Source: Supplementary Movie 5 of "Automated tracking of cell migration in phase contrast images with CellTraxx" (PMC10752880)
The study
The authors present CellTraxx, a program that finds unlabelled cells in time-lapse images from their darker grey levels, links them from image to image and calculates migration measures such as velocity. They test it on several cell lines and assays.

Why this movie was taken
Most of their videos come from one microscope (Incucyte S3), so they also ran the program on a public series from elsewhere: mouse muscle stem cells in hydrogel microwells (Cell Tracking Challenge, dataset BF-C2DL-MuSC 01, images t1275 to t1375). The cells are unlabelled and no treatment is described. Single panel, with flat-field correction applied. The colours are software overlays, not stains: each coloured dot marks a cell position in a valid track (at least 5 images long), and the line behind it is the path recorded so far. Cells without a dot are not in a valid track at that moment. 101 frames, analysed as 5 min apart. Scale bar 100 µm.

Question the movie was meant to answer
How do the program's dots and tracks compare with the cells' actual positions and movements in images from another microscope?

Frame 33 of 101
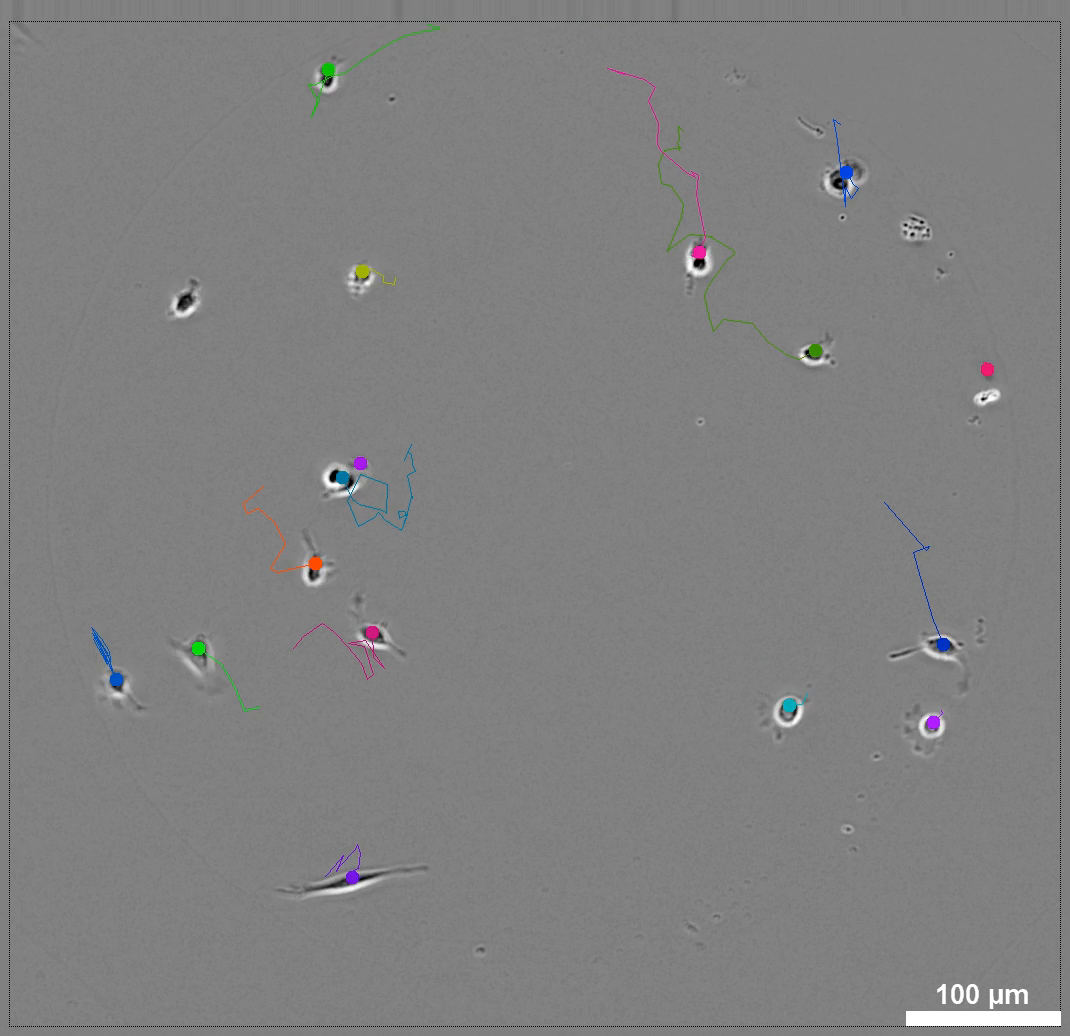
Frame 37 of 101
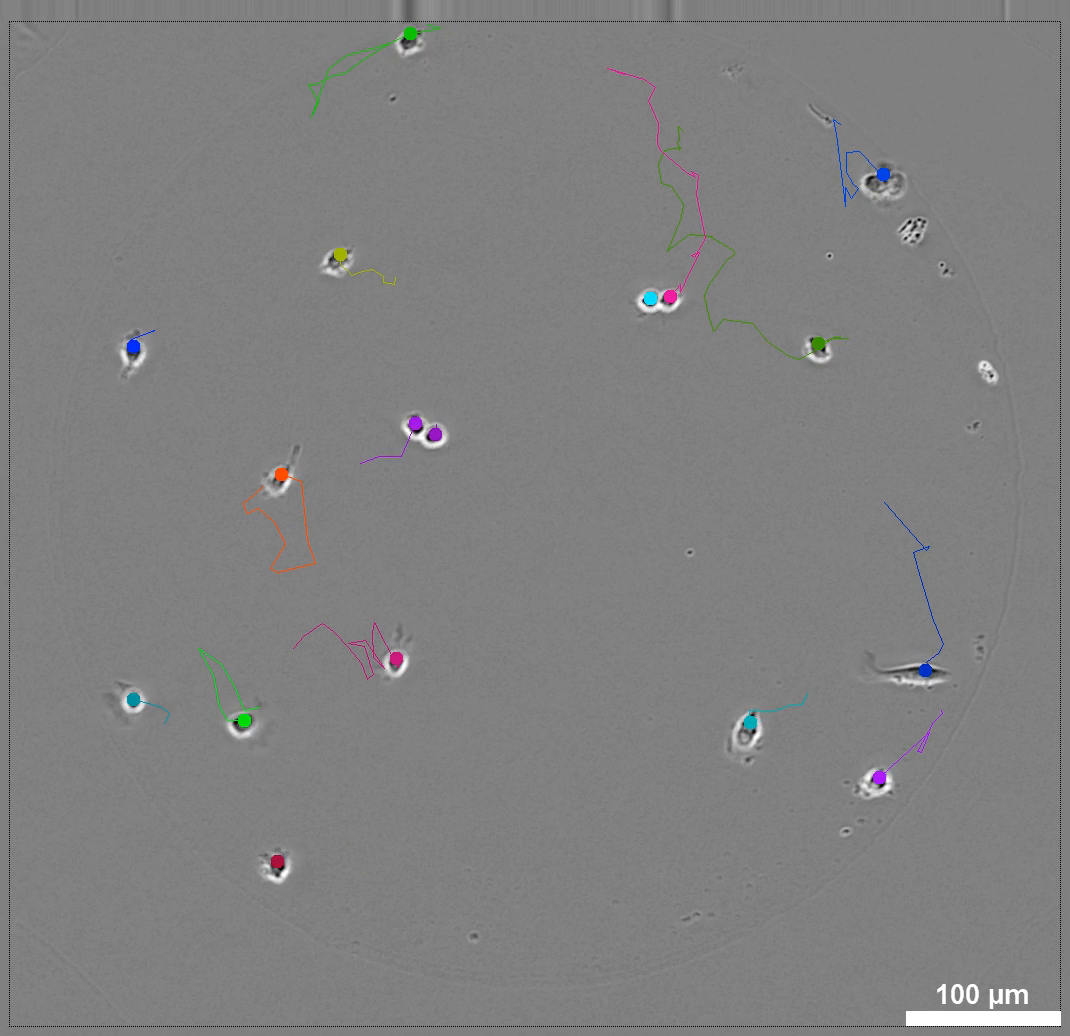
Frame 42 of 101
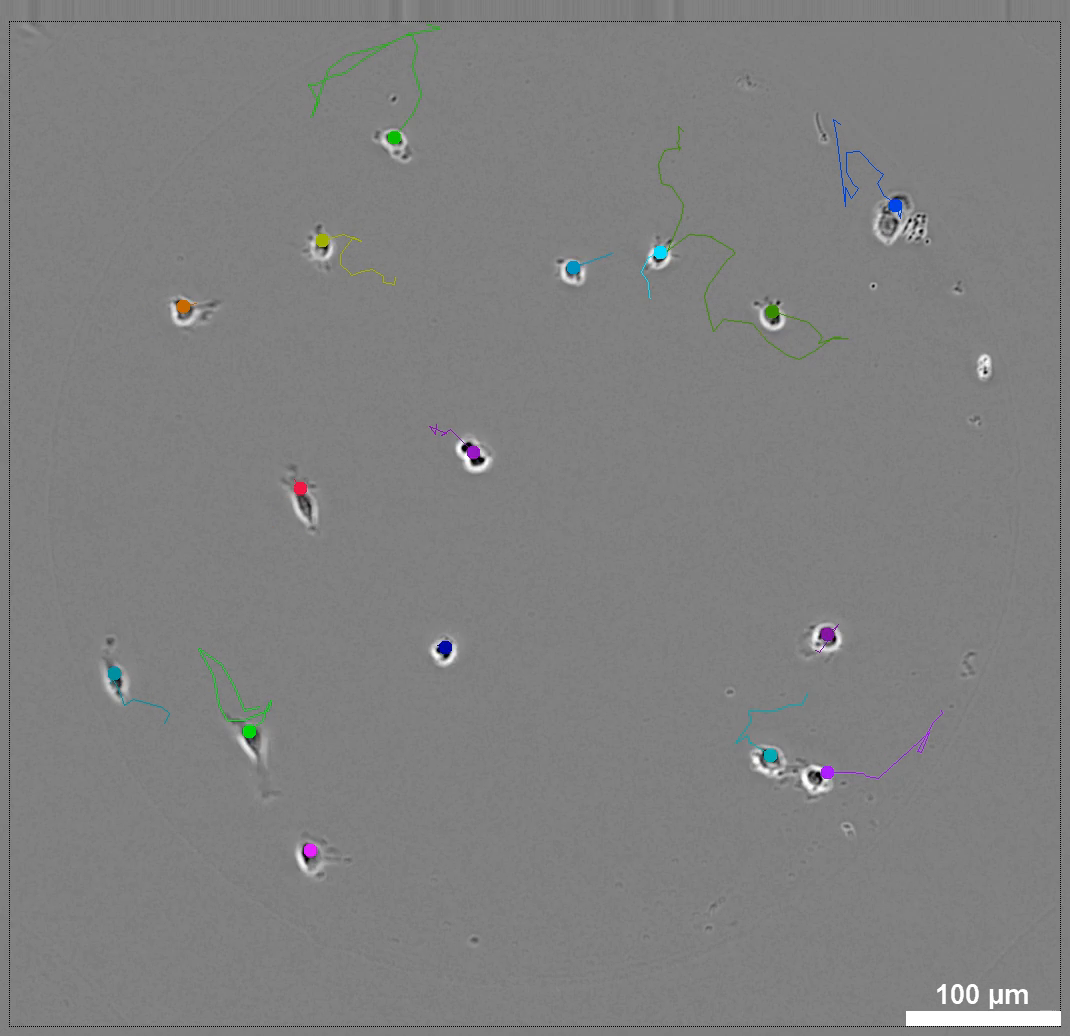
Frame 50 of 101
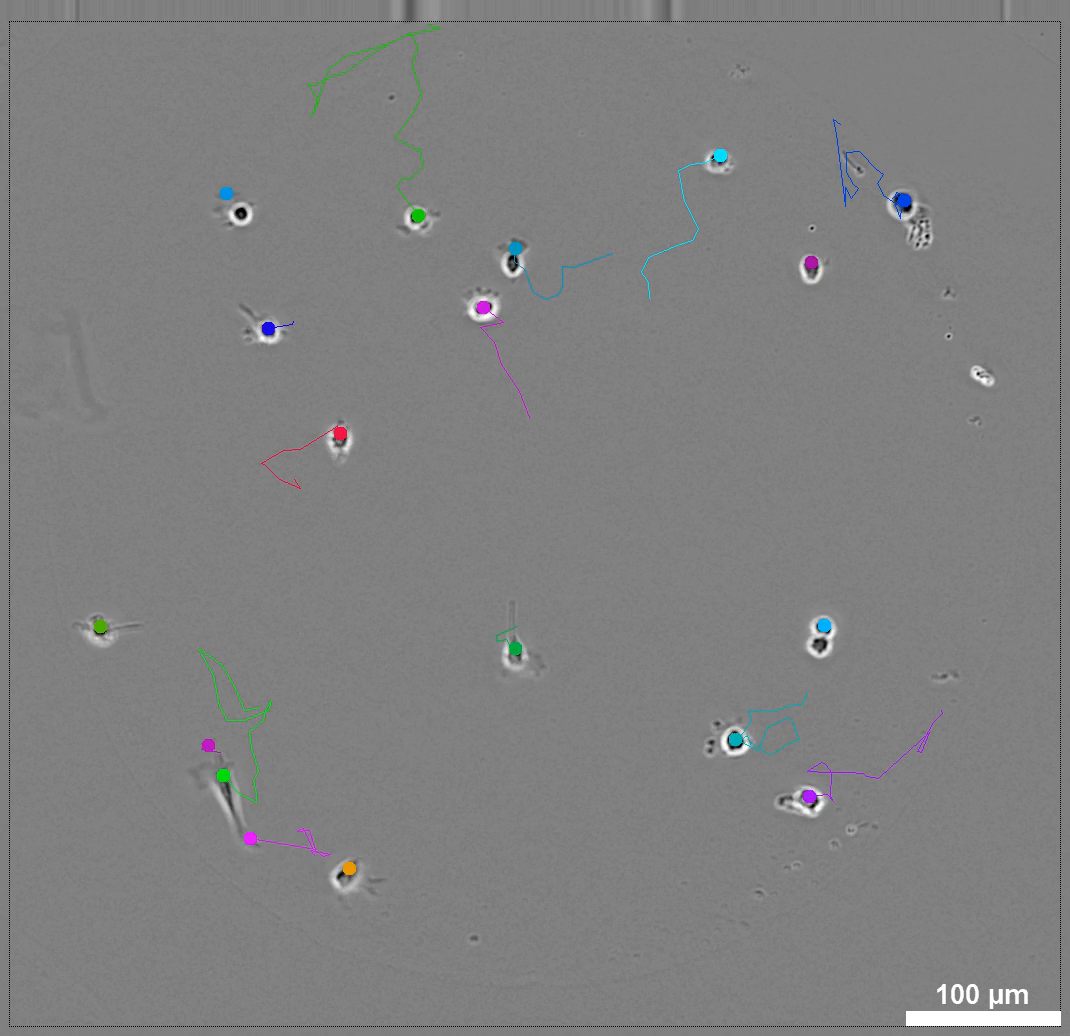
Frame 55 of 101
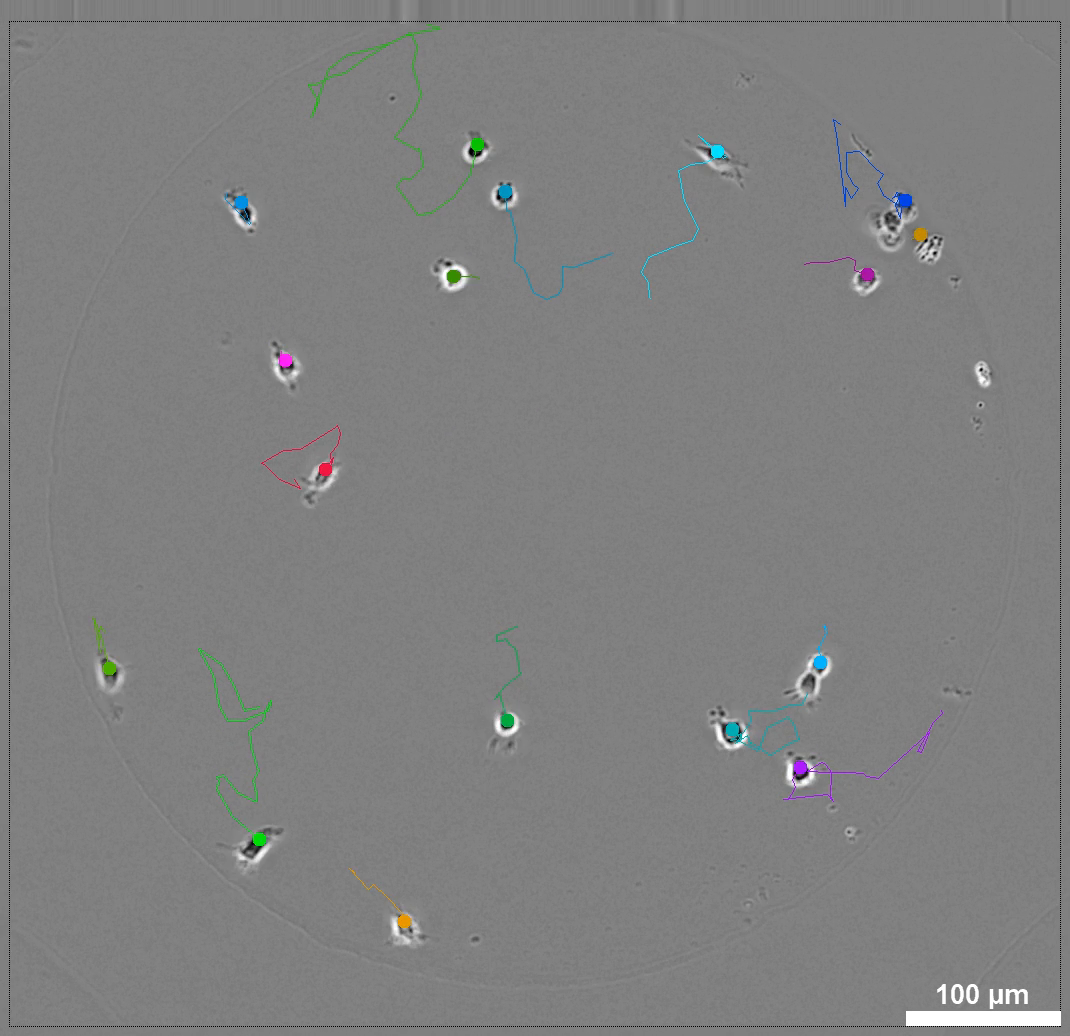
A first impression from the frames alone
Dots on bare substrate mark the former resting places of objects that have moved away. Two recurring bare-substrate dots appear at fixed sites. One is the long-term home of the granular patch. It is dotted around frames 61-69 and 81-83, when the patch is displaced, and the dot is gone by frame 86 when the patch is back. The other is the long-term home of the bright particle. A dot sits there around frames 29-33, when the particle has drifted slightly, and again from about frame 78 to the end, after the particle has moved. My notes called these generic background errors. A dark ghost left by a time-averaged flat-field correction would explain the sites and the timing, but so would a real residue or dent in the hydrogel. Earlier dots while debris was at home show that the debris itself can also be detected. A fixed false target adds near-zero velocities.

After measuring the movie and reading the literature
Background correction leaves trackable ghosts of resting debris
When a long-resting piece of debris moves away, the program's background correction leaves a faint dark ghost at its old spot, and the tracker then follows that ghost as if it were a cell.

The deciding experiment, tracking the uncorrected muscle-cell images, could not be run, so the cause below is inferred from the documented algorithm and indirect tests.

The observation holds. A granular patch and a bright particle rest at the upper-right rim. Whenever the home of one was clear of any object, a dot lay on it: 17 of 17 scored frames for the particle, 10 of 10 for the patch. Substrate there is really darker, 121-126 grey against 127-128. This concerns two sites and three tracks in one movie.

The best explanation, about 94%, is the flat-field correction. Each frame is divided by the whole-movie median of each pixel, and the authors state this works only where pixels are cell-free more than half the time. The particle home breaks that rule. Its full-movie median is pinned near background, 126, although it reads 156 while the particle is home, and ghost depth grades with past occupancy.

Two further tests bear on a residue or dent. First, at one site a dark ring exists in frames 1-50 where bodies settle only later; none of 1,000 shifted controls matched as well. A residue cannot precede its maker, and a permanent mark would be divided out. Second, PC-3 cells were shown with and without correction. Where the movie median is bright, empty substrate is 5.1 levels darker in the corrected version, against 0.1 elsewhere.

Several results are less tidy. That 5.1 is about half the prediction, and the mirror effect for dark occupants was not established. Pooled and late-half versions were flat or ungraded. The patch-home median could not be constrained. Ghost dots were not established in the four other movies opened.

The reader's near-zero velocities are only half the story. The red track followed a real cell in frames 68-77, then held to the vacated home in 78-101, sometimes pulled by passing cells; 15 of those 24 frames are strictly clear. The orange track moves 0-3 px on the ghost but jumps 13-29 px at several hand-overs. So false rest and false jumps both enter.

The paper states the condition and blames broken tracks on protrusions and drifting background. Figure S3, the only figure of this experiment, shows only tracks starting near gold-truth cells; whether captured tracks are among them is untested. Ghosts left by static objects in a background model are known from surveillance video (PMC7472150). This is an ordinary software artefact and a useful caution, with little biology in it.

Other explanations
RIVAL 1, physical residue or dent in the hydrogel, as main cause about 5%. For: same two sites; only raw images could exclude a contribution. Against: the before-occupancy ring (1 site), the pinned median at the particle home, and the Movie 10/11 difference. Cells being drawn to a pre-existing mark could mimic the ring, but a permanent mark should be divided out.
RIVAL 2, dots lingering after a lost track (<1%). Against: real darkness in unmasked pixels, dots persist and jitter; the manual draws only tracks of cells still visible.
RIVAL 3, random background noise (<1%). Against: dots in 27 of 27 clear frames at the homes; no other recurrent bare site survived checking.

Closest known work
PMC10752880 (source, opened): states the condition whose breach produces this, not the consequence.
PMC7472150 (opened, passages): nearest independent result. In surveillance video a long-static object absorbed into the background model leaves a false foreground ghost when it leaves. Same class of cause; differs in using an online background model, street scenes and no cell tracking.
PMC5472168 (BaSiC, opened, passages): describes median-per-location shading estimation; the passages read show no tracked ghosts.
PMC5470922: search listing only, not opened.
Left as new: only this instance in CellTraxx Movie 5 and the capture of a cell's track by a ghost.

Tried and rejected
Whole-field occupancy test in Movie 5: 0.2-level early effect, none late. Median with dots excluded looked bright at both homes, a masking bias; bracketing resolved the particle home only. Pooled Movie 10/11 ratio against 1/median: -0.02. Half-movie version: early graded for bright occupants (-2.3), none for dark ones; late not graded. Dark-occupant mirror test not significant. First run of the shifted-control test returned nothing because the coverage limit was too strict; rerun with 60% coverage worked. Known plate cross as positive control: the Movie 10-11 difference follows the predicted correction (r 0.48), so the measure detects a known correction. Bare-dot counts elsewhere (36/11,362 M10; 491/11,622 M11; 280/19,566 M7; 176/36,319 M6) do not isolate ghosts: uncorrected movies give them too, and many in M11 lie near the plate cross.

